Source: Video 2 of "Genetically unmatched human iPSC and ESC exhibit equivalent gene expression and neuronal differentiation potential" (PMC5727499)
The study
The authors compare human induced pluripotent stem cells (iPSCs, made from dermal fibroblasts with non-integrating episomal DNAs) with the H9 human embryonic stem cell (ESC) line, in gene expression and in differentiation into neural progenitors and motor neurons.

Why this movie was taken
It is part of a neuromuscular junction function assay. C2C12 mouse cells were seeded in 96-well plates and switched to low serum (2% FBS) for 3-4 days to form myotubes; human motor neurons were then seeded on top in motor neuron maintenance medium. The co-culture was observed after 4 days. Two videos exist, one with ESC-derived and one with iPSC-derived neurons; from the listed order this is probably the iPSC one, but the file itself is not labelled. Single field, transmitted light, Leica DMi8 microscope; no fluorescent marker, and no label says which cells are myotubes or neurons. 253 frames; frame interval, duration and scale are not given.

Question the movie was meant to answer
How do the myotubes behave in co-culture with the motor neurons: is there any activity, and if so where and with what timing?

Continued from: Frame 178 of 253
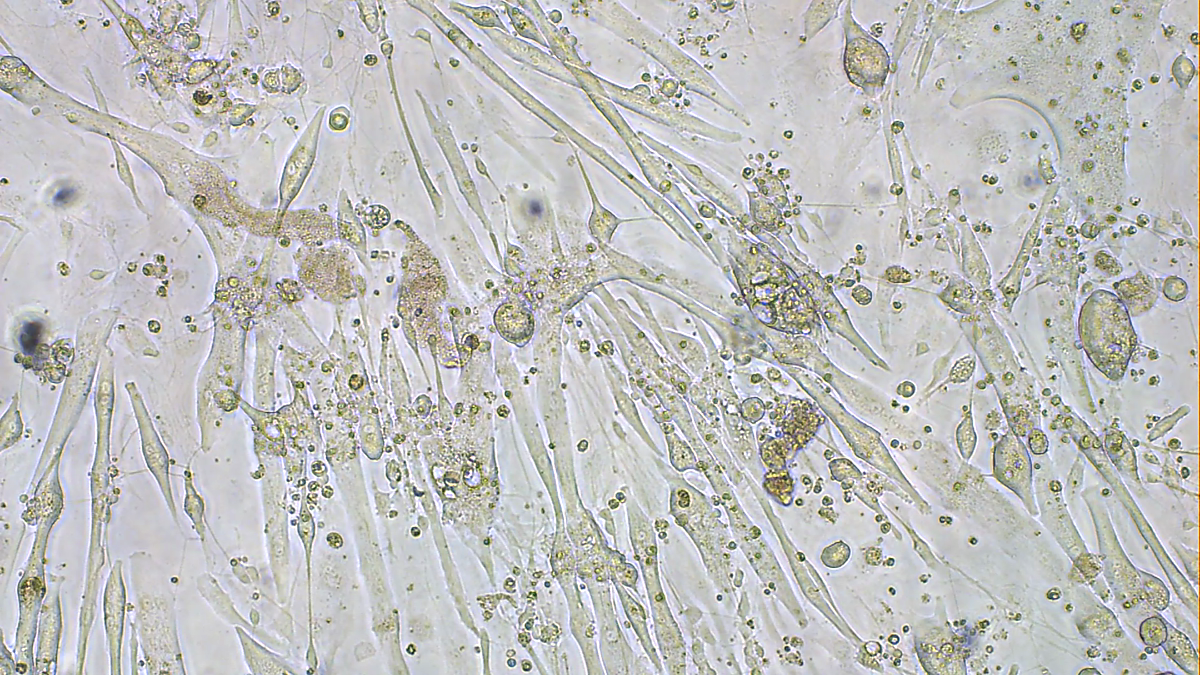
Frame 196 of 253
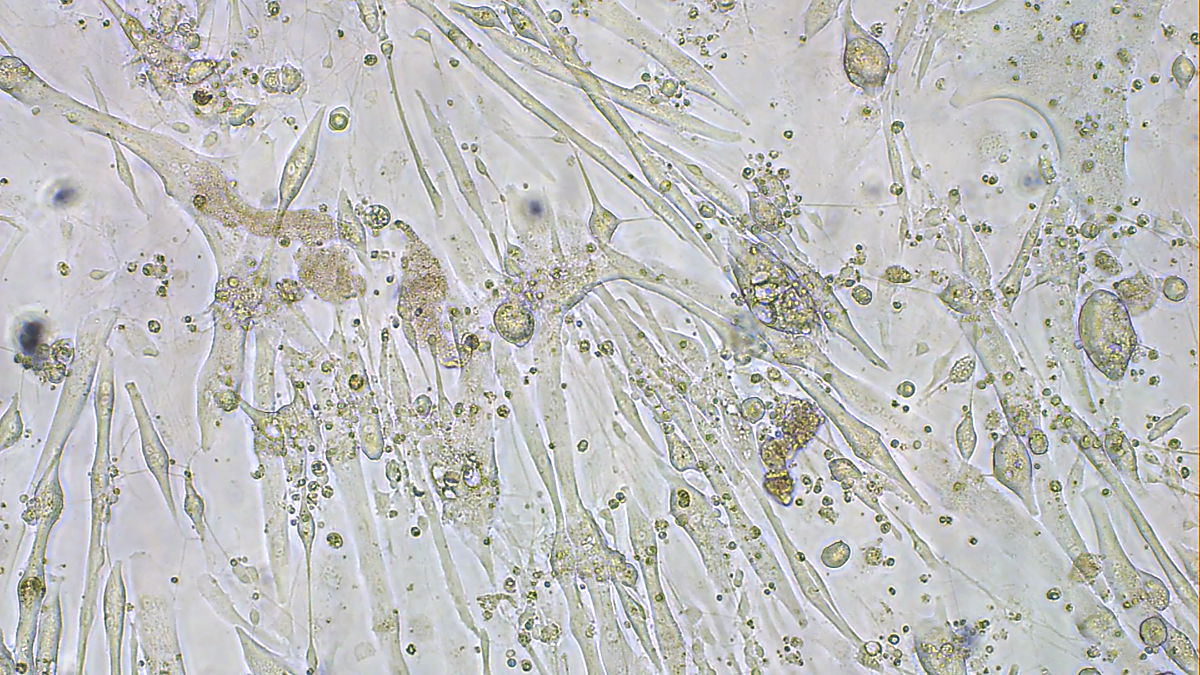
Two neighbouring tubes twitch almost together. The granular tube contracts at frames 186-188 and the slim tube with the swollen middle at frames 188-190, one or two frames apart; both then relax fully. In earlier cycles the same pair fired 6 to 22 frames apart, so this is probably two unequal rhythms drifting past each other, not a signal passing between them. The granular tube has been averaging about 26 frames between twitches and the slim tube about 33, and two such rhythms will coincide now and then by chance.

The central branched tube, the granular cluster and the crossing tube stay relaxed, and the spindle cells and fine process across the bare substrate, possibly a neurite, keep their places. The culture thus behaves as a set of separately paced muscle cells. A common burst of motor neuron firing should have moved several of them in the same frames, and none has been seen, but separate neurons innervating separate tubes would look just like this.

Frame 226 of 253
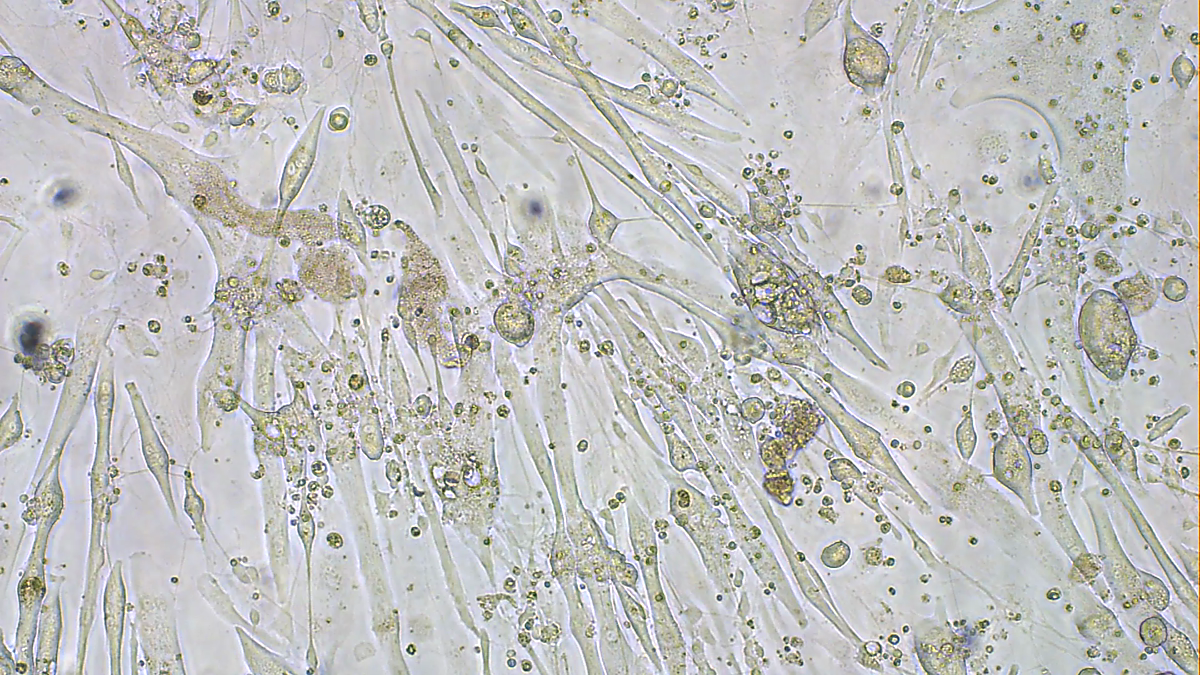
Nearly every active unit fires in this stretch. The central branched tube makes its third contraction from frame 205: rounded cell and curved edge close on the hub, with the clump on the descending branch and the distant tube moving in the same frame, and all are nearly relaxed by about frame 211. The interval is 75 frames, shorter than the last. This time the granular cluster has no twitch of its own and is merely dragged by the hub's branch, so the hub does not need it in order to fire.

The long straight tube shortens near frames 200 and 224, the granular tube at frames 211-213, and the slim tube at frames 218-219. At frames 223-224 the clump of cells beyond the granular tube is jerked toward the edge of view by about as much as the hub moves, then eases back; an active tube mostly out of sight may be pulling it. The granular body beside the hub is tugged by the hub's twitch, while the one beside the granular tube stays still, so neither shows contraction of its own here.

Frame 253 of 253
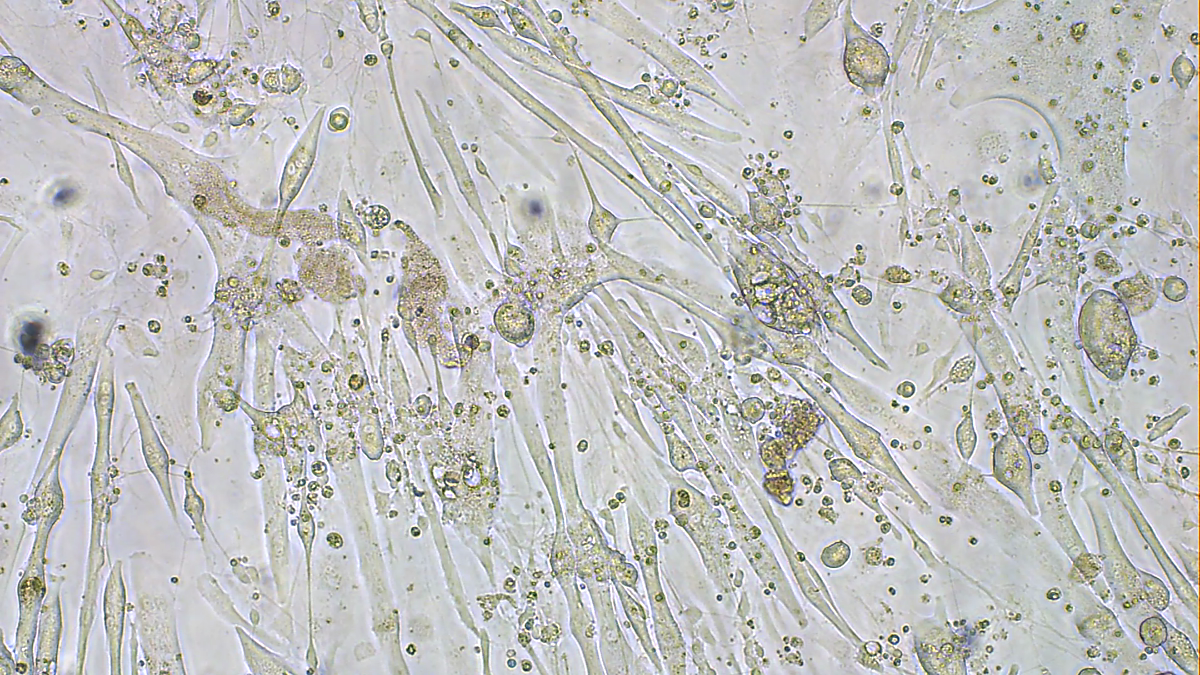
The culture ends active, not at rest. The granular tube contracts at frames 236-237 and the granular cluster at frames 236-238. The central branched tube follows with its fourth twitch, from frame 239: rounded cell and curved edge close on the hub, and the clump on its descending branch shortens with it. The slim tube with the swollen middle fires at frames 242-244, and the long straight tube starts to shorten again in the very last frame. The hub's latest interval is only 34 frames, after 93 and 75, so it is irregular and may be speeding up; three intervals are too few to say.

The cluster has now led three of the hub's four twitches by one to four frames, which suggests coupling, though not a fixed delay. Elsewhere, tubes keep their own timing, there is no field-wide wave, and every tube that contracts relaxes. The myotubes clearly contract. Whether human motor neurons drive them cannot be decided here; that would need identified neurons, neuronal stimulation, calcium or voltage recording, and nicotinic receptor block beside a neuron-free control.

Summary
C2C12 myoblasts in low serum fuse into multinucleated myotubes. At a working neuromuscular junction, motor neuron acetylcholine depolarises the muscle membrane, calcium leaves the sarcoplasmic reticulum and actomyosin shortens the cell. In this co-culture several myotubes twitch repeatedly, each on its own schedule. The granular tube contracts ten times, about every 26 frames (16-34). A slim tube with a swollen middle contracts eight times, about every 31 frames (25-37). A long straight tube running past the central hub makes nine small twitches, 23-27 frames apart, and starts a tenth in the last frame. The central branched tube contracts four times, peaking at frames 38, 131, 206 and 240; its hub, a clump far down one branch and a distant stretch of tube all start within the same frame. The granular cluster twitches near frames 34, 131 and 238. A crossing tube makes one slower contraction at frames 95-103, and a cell clump at the edge of view is jerked once, near frame 224. Most twitches peak within three frames, are half relaxed about two frames later and return to the starting shape. Many slim tubes and spindle cells never move by themselves. Without a frame interval, none of these periods converts to seconds.

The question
Yes, the myotubes are active. The contractions are small, a few per cent of a cell's width, but repeatable in size and direction, and the ends of a tube converge while neighbours stay still. Activity is local: units differ in rhythm, and no wave or common burst crosses the field. Only the cluster and hub seem linked, the cluster starting first, by one to four frames, in three of the hub's four twitches. The other co-culture video of the study likewise shows several tubes twitching at separate rhythms, so the behaviour is not confined to this field. Neither video has a receptor block or neuron-free control, and no neuron is labelled, so motor neuron drive is not shown. The literature differs on the baseline: C2C12 myotubes alone twitched every 7 s or so in one study, with more twitches beside neuron-like cells (PMC12108711), whereas another saw no spontaneous contraction of C2C12 tissue with or without human motor neurons (PMC8282350).

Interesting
First, the central branched tube shortens at distant sites within one frame, which suggests one electrically continuous or coupled unit; most slim tubes fanning from it do not twitch, so touching the hub is not enough. I am fairly confident of the synchrony, less of shared cytoplasm. Dye injection, a gap junction blocker and voltage imaging would test it.

Second, the granular bodies are not all alike. The granular cluster contracts by itself, so it contains or overlies living muscle; the body beside the hub is only tugged, and the one beside the granular tube does not move. Those two could be dying cells, detached myotubes or neural aggregates. Myosin heavy chain, a human nuclear antigen and a viability dye would separate these possibilities.

Third, the separate rhythms could come from pacemaking in each myotube or from separate motor axons. Adding a nicotinic blocker while filming would decide: intrinsic twitches should persist and nerve-driven ones stop. The fine, straight processes could be neurites or retraction fibres; neurofilament, human-specific staining and α-bungarotoxin would show which of them, if any, end on the tubes that twitch.

